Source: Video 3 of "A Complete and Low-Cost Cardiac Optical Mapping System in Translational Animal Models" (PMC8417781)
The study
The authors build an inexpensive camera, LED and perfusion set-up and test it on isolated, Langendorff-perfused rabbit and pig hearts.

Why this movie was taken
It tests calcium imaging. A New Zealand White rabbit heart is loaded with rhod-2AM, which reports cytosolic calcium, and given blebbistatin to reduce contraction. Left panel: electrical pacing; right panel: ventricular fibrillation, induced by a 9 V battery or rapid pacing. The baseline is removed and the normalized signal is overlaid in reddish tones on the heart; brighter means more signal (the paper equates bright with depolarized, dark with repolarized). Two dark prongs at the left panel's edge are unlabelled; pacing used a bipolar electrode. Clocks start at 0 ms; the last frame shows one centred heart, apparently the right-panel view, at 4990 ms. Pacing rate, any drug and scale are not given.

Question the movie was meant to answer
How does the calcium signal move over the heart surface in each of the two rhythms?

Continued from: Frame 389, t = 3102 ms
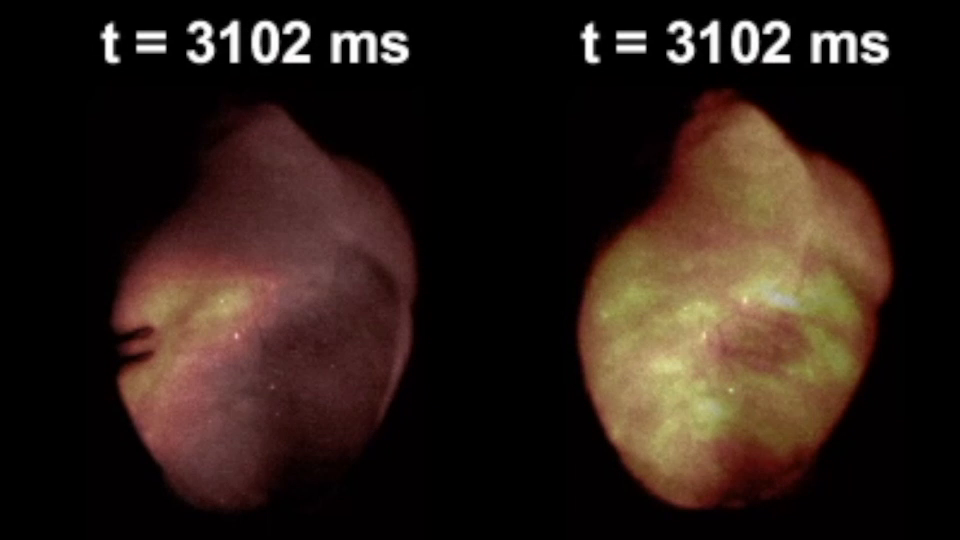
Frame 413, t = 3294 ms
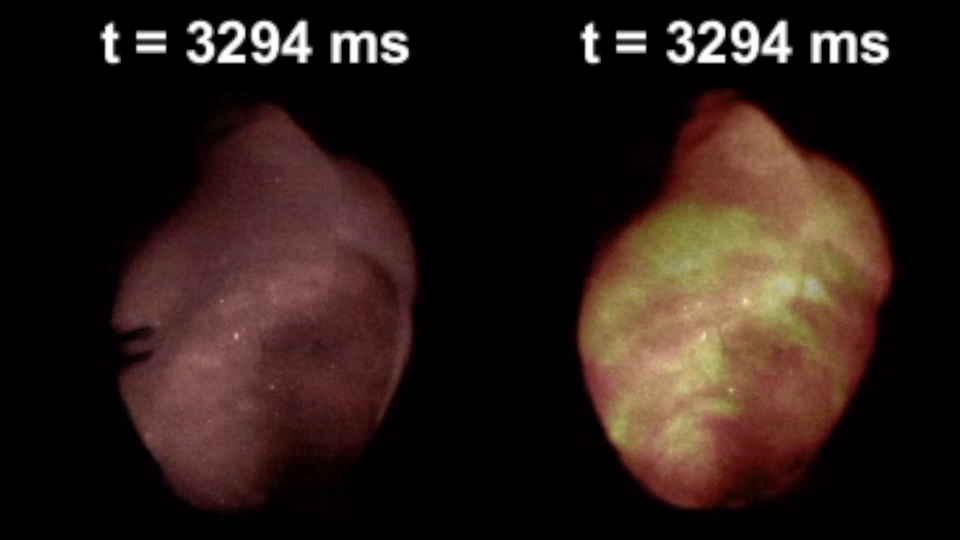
The paced ventricles complete their thirteenth calcium transient at the same regular interval. Release reaches nearly the whole responsive sheet by 3134 ms. Clearance is evident beside the electrode by 3198 ms, the late-activated far margin recovers last, and the sheet is low at 3294 ms with no new front, as expected about 250 ms per beat.

The fibrillating ventricles narrow their activity to an oblique strip at 3134 ms, are almost wholly high at 3166 ms, narrow again at 3198 ms and recover a broad oblique band by 3262 ms. That band closely resembles the one 128 ms earlier, so wavelets probably reuse a path here, but no circuit is traceable. Their appendage is high at 3166 to 3182 ms, about 160 ms after its previous peak.

One caution: nearly the whole surface, including the basal lobe, dims between 3182 and 3198 ms, far faster than the paced heart clears calcium. Apparent coordination of this kind may therefore partly reflect normalized small transients, motion or light fluctuation.

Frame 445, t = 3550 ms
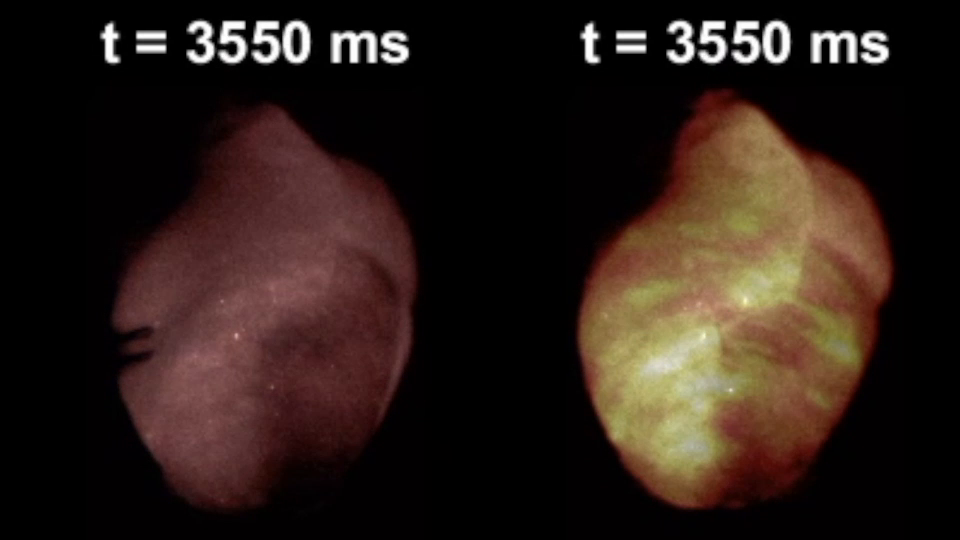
The paced ventricles complete their fourteenth calcium transient, still at a regular interval. The sheet is fully recovered at 3326 ms, and release has filled nearly all the responsive tissue by 3390 ms. Clearance starts beside the electrode by 3454 ms, and calcium is low again at 3550 ms. The next front is not due until about 3590 ms.

The fibrillating ventricles stay active throughout. High calcium leaves a basal band for the lower ventricle by 3326 ms, concentrates in mid-ventricular strips at 3422 ms, spreads widely at 3454 ms, shrinks toward a basal focus at 3518 ms and returns to the lower ventricle at 3550 ms. Wavelets probably re-enter whichever cells have recovered, but no circuit is traceable. The sharp edge of the lower high area matches a step in resting brightness in the paced view, so it probably marks a change in dye or light, not conduction block.

Their appendage is high at 3310 to 3326 ms and peaks at 3454 ms, a roughly 145 ms interval. The basal lobe is high at 3550 ms, when the appendage is low, further separating the two.

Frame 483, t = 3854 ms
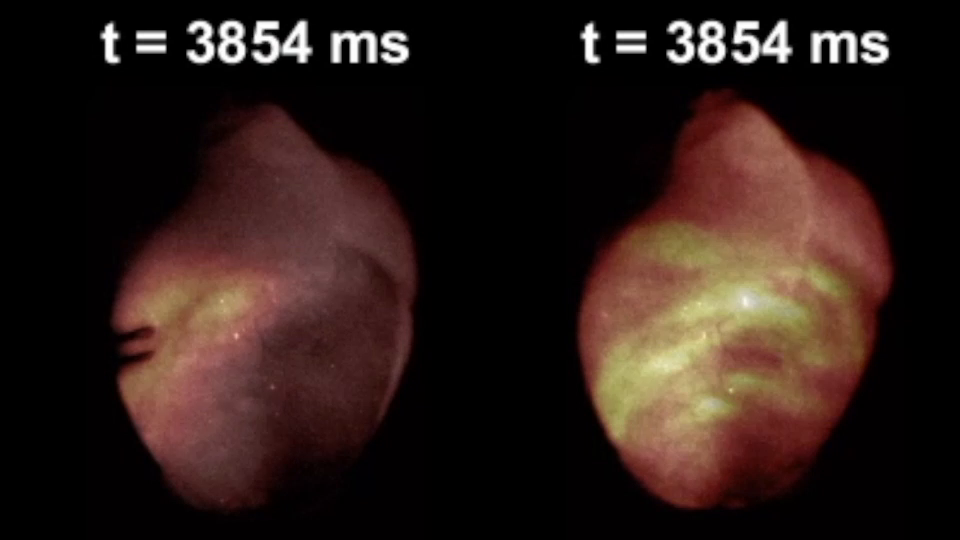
The paced ventricles complete their fifteenth calcium transient and begin a sixteenth on schedule. Release starts as an oblique streak beside the electrode at 3598 ms, close to the predicted 3590 ms, and fills nearly the whole responsive sheet by 3646 ms. Clearance is slower: tissue near the electrode dims by 3710 ms, the far side follows, and the sheet is low at 3806 ms. The 3854 ms front has gone slightly farther than at 3598 ms, as a cycle just under 256 ms predicts.

In the fibrillating ventricles, high calcium leaves the lower ventricle for mid-ventricular bands by 3598 ms and spreads toward the base by 3646 ms. Nearly the whole surface is high for a moment at 3822 ms, then banded again at 3854 ms with apex and base low. Wavelets probably keep finding recovered tissue; no circuit is traceable.

Their appendage is high at 3598 to 3614 ms and peaks strongly at 3758 ms, about 145 ms later. The basal lobe is low at 3598 ms but brightest at 3822 ms, with the ventricles. In paced beats it rises slightly and together with the nearby ventricle, so it is probably ventricular outflow or a vessel root lit partly by scattered light.

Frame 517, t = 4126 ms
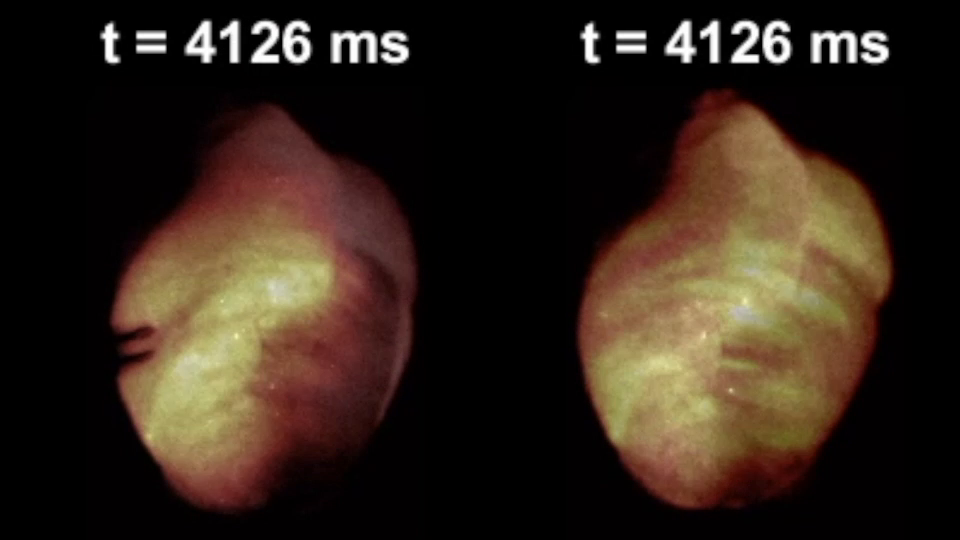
The paced ventricles complete their sixteenth calcium transient and are well into a seventeenth, keeping their regular interval. Release crosses to the far side by 3902 ms. Tissue beside the electrode is already dimming at 3934 ms, most calcium is cleared by 3998 ms, and the sheet is lowest near 4078 ms. At 4126 ms the electrode half is near its peak while the far half has barely begun to rise. That far half activates later; it also looks dimmer, but mainly because it is dim at rest, since much of it rises by a comparable fraction.

In the fibrillating ventricles, high calcium lies beside the appendage and along the opposite margin at 3998 ms, in the mid-ventricle at 4030 ms, broadly near the base at 4046 to 4062 ms, and in the opposite lower ventricle by 4078 ms. Because the base lights again in the middle of this sequence, it is not one oblique wave; separate wavelets or breakthroughs fit better. No circuit is traceable. Activity is widespread again by 4126 ms, with fine stripes.

Their appendage is high at 3902 ms, low at 3998 to 4030 ms and high again from 4062 to 4126 ms, an interval of roughly 175 ms.

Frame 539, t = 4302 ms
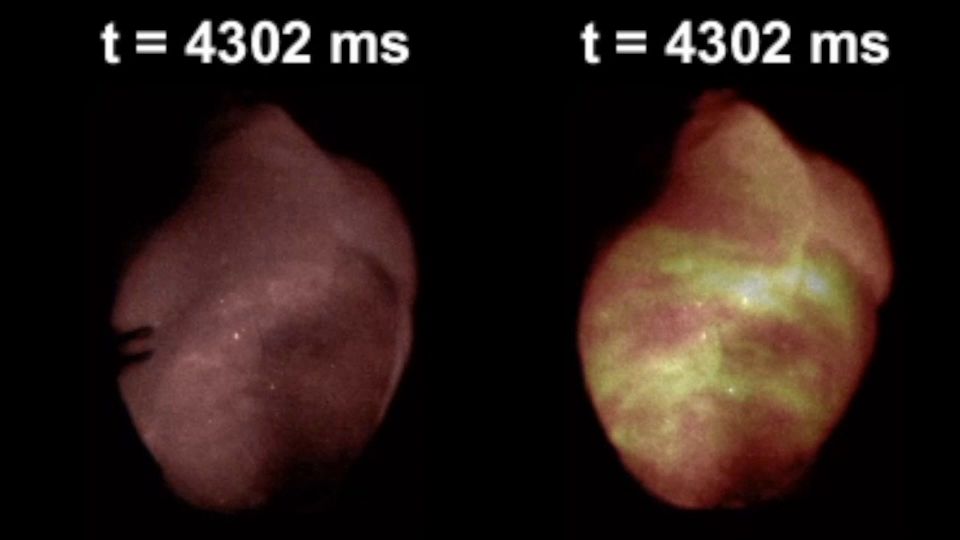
The paced ventricles complete their seventeenth calcium transient. Release reaches the far margin by 4158 ms. A central patch in that half looks dim, but it is dim at rest and rises by as large a fraction as its neighbours, so its myocytes probably release calcium normally. Clearance then takes over: tissue beside the electrode dims first at 4190 ms, and the late-activated far band holds calcium longest at 4222 ms. The appendage brightens faintly at 4206 ms, again after the ventricles. The steepest fall follows by 4254 ms, and the sheet is low at 4302 ms. No new front is due until about 4340 ms.

In the fibrillating ventricles, the lower ventricle is high at 4254 and 4270 ms, and a separate basal band then dominates at 4286 to 4302 ms. The second area appears apart from the first instead of growing out of it, so this need not be one wave; no circuit is traceable. Their appendage is low at 4158 to 4190 ms and high from 4238 to 4270 ms, about 160 ms after its previous peak.

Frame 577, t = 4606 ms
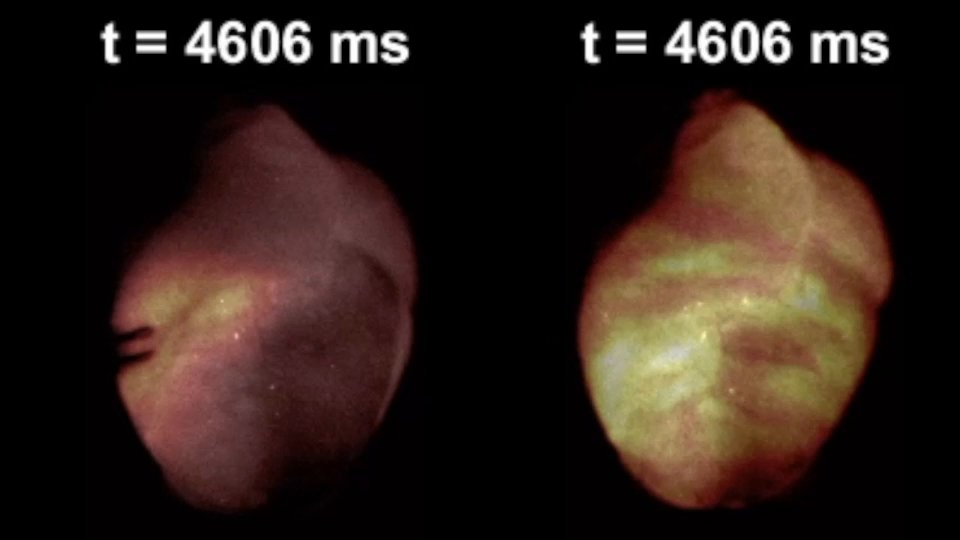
The paced ventricles complete their eighteenth calcium transient and begin a nineteenth on schedule. Release starts beside the electrode by 4350 ms, as predicted, and fills nearly all the responsive sheet by 4414 ms. Electrode-side cells dim first at 4446 ms. By 4510 ms only slight excess calcium remains, relatively most in the far band, and the sheet is low at 4558 ms. The 4606 ms front is slightly larger than at 4350 ms, as a 251 ms cycle predicts.

In the fibrillating ventricles, high calcium lies beside the appendage at 4510 ms, in a mid-ventricular band at 4558 ms, and in the opposite lower ventricle at 4606 ms. This order resembles that of 3998 to 4078 ms, but the individual patterns do not match, and a basal band is still present at 4574 to 4590 ms. One wave along a reused route is therefore not shown, and no circuit is traceable.

Their appendage peaks at 4366 and 4542 ms, about 175 ms apart. The 4366 ms peak follows the 4238 ms one by about 130 ms, so its rhythm continues at uneven intervals.

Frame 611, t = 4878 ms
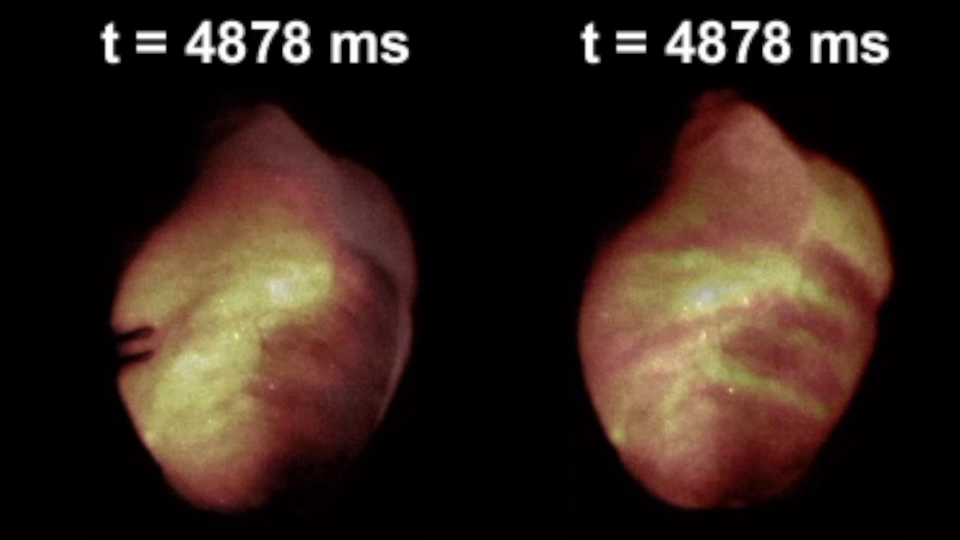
The paced ventricles complete their nineteenth calcium transient and are well into a twentieth, still regular. Release reaches nearly all the responsive sheet by 4654 ms. Clearance is visible first beside the electrode at 4702 ms, the late-activated far side recovers last, and the sheet is lowest at 4830 ms. At 4878 ms the electrode half is high while the far half has only begun to rise, just as at 4126 ms; three cycles in 752 ms again give about 251 ms per beat.

In the fibrillating ventricles, a basal band beside the appendage at 4654 to 4702 ms gives way to high calcium in the mid and opposite lower ventricle by 4718 to 4734 ms, which could be one spreading wave. From 4798 to 4830 ms, however, separate basal and apical areas are high together, and a basal band returns by 4878 ms. No fixed route is established and no circuit is traceable. Their appendage is high from 4734 to 4766 ms, low at 4830 ms and modestly high at 4878 ms. The gap before 4734 ms, nearly 200 ms, is unusually long, so its rhythm is still irregular.

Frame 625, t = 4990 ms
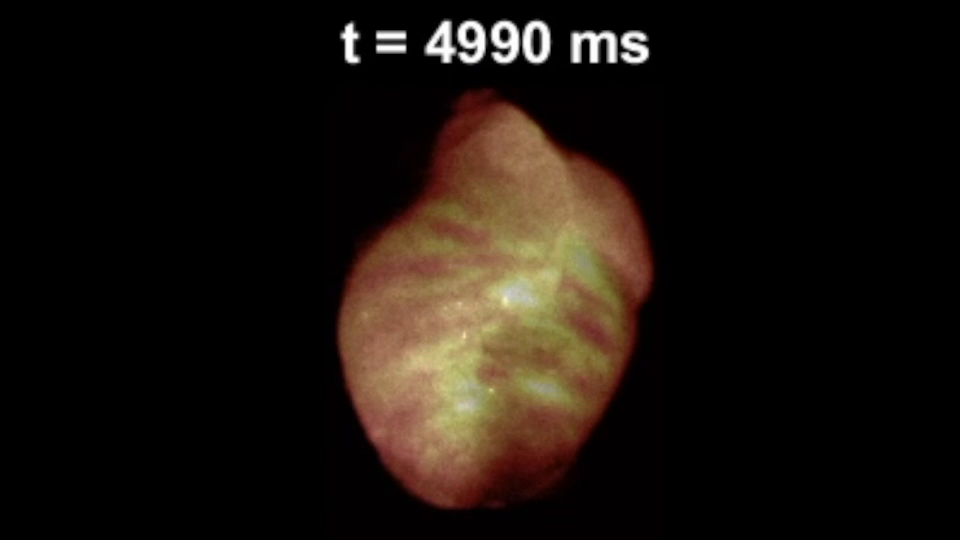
The paced ventricles nearly finish their twentieth calcium transient before their recording ends. Release reaches the far half by 4894 ms, tissue beside the electrode dims by 4926 ms, and at 4974 ms the whole sheet is well into its fall, with the far side latest. Each beat, probably one captured stimulus, therefore produces one orderly wave, with rapid release and slower clearance, probably by SERCA and the exchanger.

The fibrillating ventricles are still reshuffling calcium at the end. A bright oblique band lies at the opposite margin by 4894 ms and shifts stepwise toward the lower ventricle at 4910 and 4926 ms, one of the clearer local movements. A broad oblique band follows at 4958 ms, then narrows. At 4990 ms (the lone heart, without prongs, continues this pattern) several separate areas are high together, favouring multiple wavelets over one simple wave, though surface breakthroughs from deeper muscle could look similar. No re-entrant circuit was ever traced.

Their appendage falls from its modest 4878 to 4894 ms high to a low at 4958 to 4974 ms while the ventricles stay active, again suggesting a slower rhythm of its own or one filtered by the AV node.

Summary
In the ventricles, gap junctions spread depolarization from myocyte to myocyte. Each depolarization admits calcium through L-type channels and triggers a larger ryanodine-receptor release, which SERCA and the sodium-calcium exchanger then clear. This is known physiology; the movie shows only the rhod-2 calcium signal, if the file is matched correctly. Both views are probably the same heart.

The paced ventricles completed or nearly completed 20 transients between 0 and about 4974 ms, one every 250.6 ms (about 240 per minute). Release began beside the electrode (1086, 2590, 3598 ms), was about halfway across at 1358 ms, and activated the whole visible ventricle within about 50 ms. Clearance was slower: each region stayed above half its peak for about 110 ms, nearly the same everywhere, so recovery followed the order of activation. The appendage gave a small transient after every paced beat, about 70 ms behind the ventricle beside it.

The fibrillating ventricles stayed active for the whole recording. Calcium bands formed, merged and moved (0, 1358, 3854, 4990 ms) without a sustained shared low phase, though nearly everything dimmed for a moment at times (206, 2478 ms). Wavelets probably re-excited cells before clearance finished. The appendage cycled more slowly, about every 150 ms with uneven intervals.

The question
The movie answers clearly for pacing and only partly for fibrillation. In the paced heart, calcium release travels as one wave from the electrode across the ventricles, then declines in the order of activation. The 1086, 1358, 3854 and 4878 ms frames show the front, and 2542 ms shows recovery; the kymograph confirms regular repetition. The wave's main front stops at the appendage, which follows late.

In fibrillation, calcium moves as changing, fragmented bands with several high areas at once (0, 3854, 4990 ms). Patterns rarely repeated; the clearest repeat was 128 ms apart (3134 and 3262 ms). Local movements could be followed briefly (4894 to 4926 ms), but no fixed route was found. Re-entry, wavelet number and breakthrough from deeper muscle stay unresolved. Normalization and uneven tissue brightness exaggerate some bands. One dim patch in the late-activated half rises by a normal fraction in paced beats, so it is not weakly releasing tissue. Without a scale no conduction speed follows.

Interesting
1. The appendage follows every paced beat about 70 ms after the neighbouring ventricle (206, 446, 1214, 4206 ms), and in fibrillation it cycles near 150 ms (about 390 per minute). Paced beats probably conduct backwards through the AV node, so in fibrillation the atrium could be driven by filtered ventricular waves or by its own tachyarrhythmia. Forward AV conduction in isolated rabbit hearts takes about 100 ms at 300 ms cycles (PMC4070392), so the delay is plausible. I am fairly confident of the late paced rise, less of its route. Atrial electrograms, with and without AV-node ablation, would test it.

2. Paced release first spreads as an oblique area, more than twice as long as wide, from the electrode toward the base (1598, 2350, 3854 ms), suggesting faster conduction along epicardial fibres. I am fairly confident of the shape, less of the cause, since early activation of deeper tissue and the curved margin could also shape it. Pacing several sites and comparing the fronts with fibre orientation from diffusion MRI would help.

3. In fibrillation, much of the electrode-side ventricle fluctuates near 17 times a second (about 60 ms per cycle), other regions nearer 7. Voltage fibrillation in blebbistatin-treated rabbit hearts averaged 9 ± 2 Hz (PMC7264405). Overlapping wavelets, a fast local driver or the normalization could explain the difference. I am moderately confident of the rate in this display, not of its cause. Unprocessed simultaneous voltage and calcium recordings would separate these.

